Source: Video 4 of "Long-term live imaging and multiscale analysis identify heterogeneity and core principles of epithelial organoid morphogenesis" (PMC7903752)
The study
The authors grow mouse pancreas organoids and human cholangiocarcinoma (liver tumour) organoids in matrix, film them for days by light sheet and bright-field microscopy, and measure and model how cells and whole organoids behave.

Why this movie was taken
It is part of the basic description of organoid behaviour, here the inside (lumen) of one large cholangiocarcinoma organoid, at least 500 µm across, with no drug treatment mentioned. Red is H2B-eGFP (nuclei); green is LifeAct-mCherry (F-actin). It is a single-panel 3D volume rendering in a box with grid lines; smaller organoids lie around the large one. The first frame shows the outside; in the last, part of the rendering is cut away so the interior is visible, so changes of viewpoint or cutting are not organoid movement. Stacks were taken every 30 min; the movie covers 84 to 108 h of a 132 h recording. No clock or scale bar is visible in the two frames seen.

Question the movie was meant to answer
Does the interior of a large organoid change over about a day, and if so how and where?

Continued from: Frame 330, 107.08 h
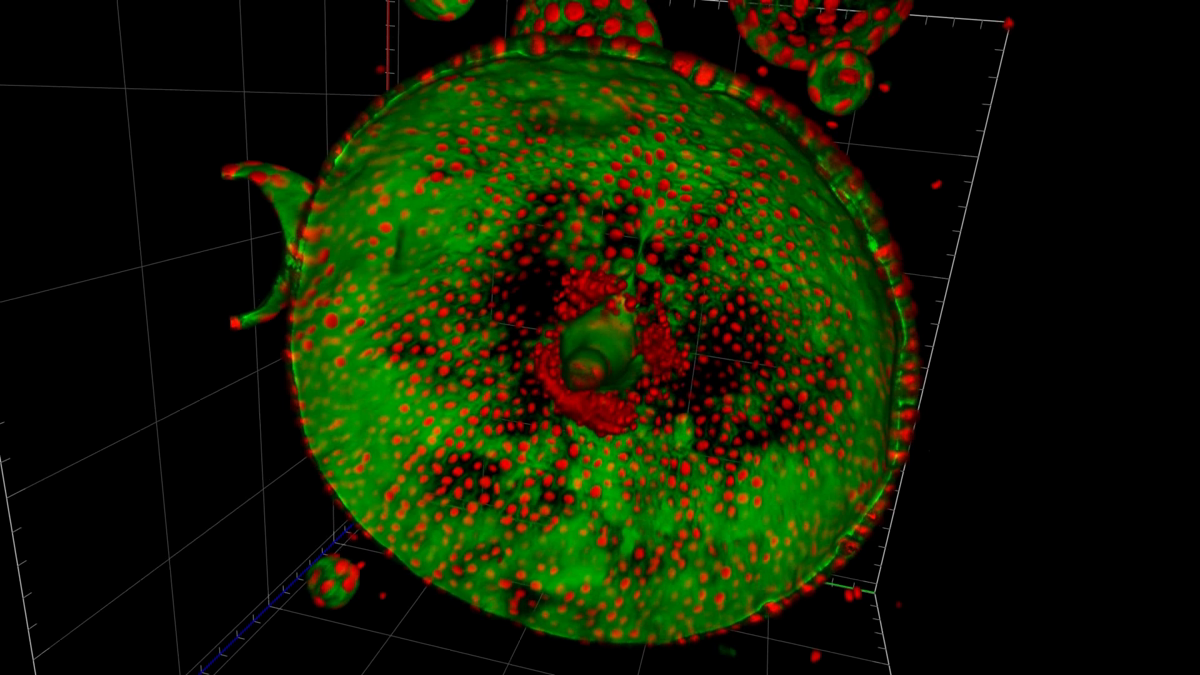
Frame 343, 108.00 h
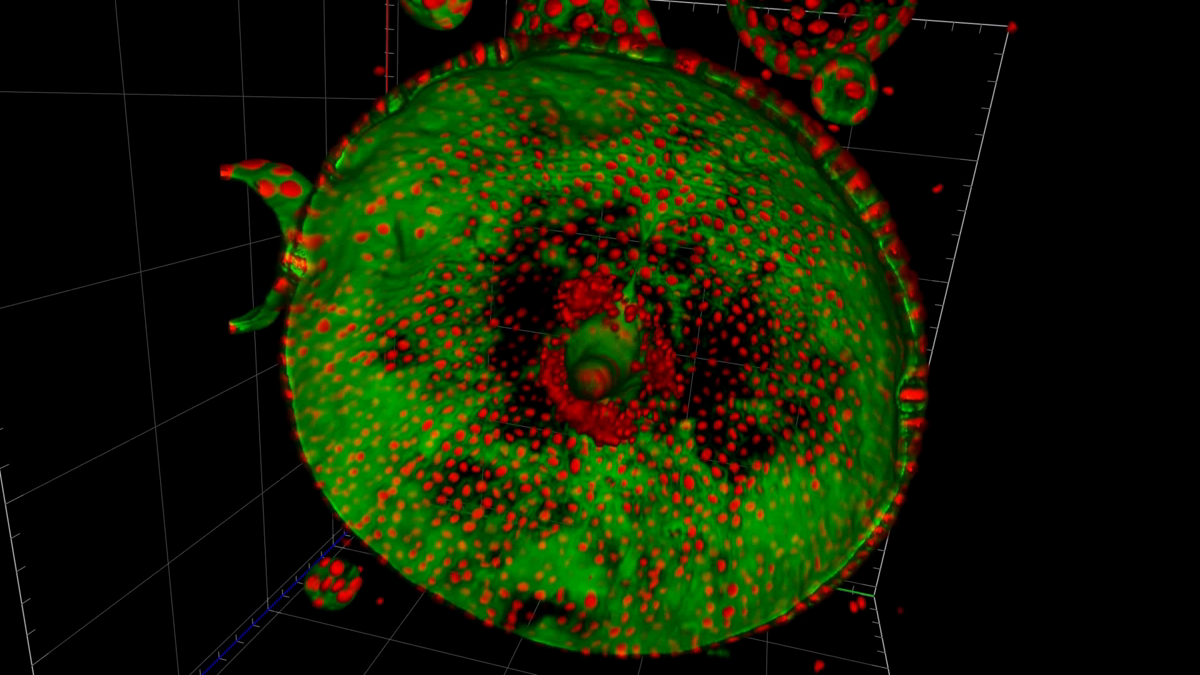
The large organoid's interior changes little over these last three stacks: its thin wall still encloses one wide lumen, and the shrunken H2B-rich mass remains near the centre, around the stalk. The rim widens by only about 2%, which continues the swelling but is close to what small shifts between stacks could produce.

A fine LifeAct thread still tapers from its broad foot on the wall to a small cone on the mass and is almost continuous, so this bridge is stretched to a thread but has not visibly parted.

The round body with H2B signal persists inside the LifeAct-covered flare, supporting a cellular stalk crossed by the cut over an empty cavity. Patchy LifeAct varies between stacks while the nuclear mosaic stays intact, favouring variable signal or thin apical actin over wall loss.

At 108 h one rim cell has a bright nucleus and bulges lumenward. It could be rounding for mitosis, but a single time point cannot show division.

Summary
Cholangiocarcinoma cells form a closed epithelium around fluid. In comparable cysts, ion transport draws in water and tight junctions hold it, stretching the wall while division adds area. From 84 to about 98 h on the labels the movie shows one stack from all sides and then cuts it open, so nothing there reports change. The wall is thin, roughly one nucleus thick, with nuclei outward and LifeAct-rich surfaces inward. It dips inward at a hollow from which a stalk of tissue runs into the lumen. Another rendering of this organoid, from the side, shows the stalk as a column spanning wall to wall. A crowded, granular H2B-rich mass surrounds it, and nucleated bridges run to the wall.

Time then runs for 31 further stacks, about 15 h at 30 min each or somewhat over 45 min each if they span the stated day. The rim widens by about 25% (at most about 2% from the view). One bridge thins, beads, parts at about 103 h and retracts; another ends as a fine thread. The mass loses about a third of its dense area but stays in place.

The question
Yes. The interior changes, mainly where bridges and the central column join the inner tissue to the wall. At 98.3 h both bridges are broad; by 103 h one has broken and by 105.7 h its stub has gone; at 108.00 h the other is a thread. The shell swells throughout, and the side view shows the column's waist narrowing to a thread. The cut is stationary while time runs, and both ends of the broken bridge remain visible, so cutting does not explain the break. Stretching by swelling is the best reading; the movie measures no pressure or tension and does not show the cause. The labels before about 98 h are not tissue time.

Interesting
1. The column and bridges could be remnants of a partition left when organoids fused. Moderate confidence: another movie of these cells shows two organoids fusing and the double wall between them opening and receding, but no fusion is seen here. In other cysts raised luminal pressure drives lumens to merge (PMC12238380). Epithelial projections that meet can also form pillars, as in the inner ear (PMC10273346). Test by mixing differently labelled organoids, filming from seeding, and cutting bridges by laser to measure recoil.

2. The H2B-rich mass, with granules smaller than wall nuclei and little LifeAct, is probably shed or dying cells caught around the column. Moderately sure of cell accumulation, unsure of death. Its shrinkage could be breakdown, scattering or loss from view. Test with a live caspase reporter and tracking of extruded cells.

3. LifeAct-poor areas around the column roughly double during the time course, yet evenly spaced nuclei cross much of them. The stretched wall may have thinner apical actin there, but lost signal with depth, or the display threshold, is at least as likely. Low confidence. Test with phalloidin after fixation, imaging from opposite sides, and swelling by forskolin, which swells human gallbladder organoids (PMC9171199).

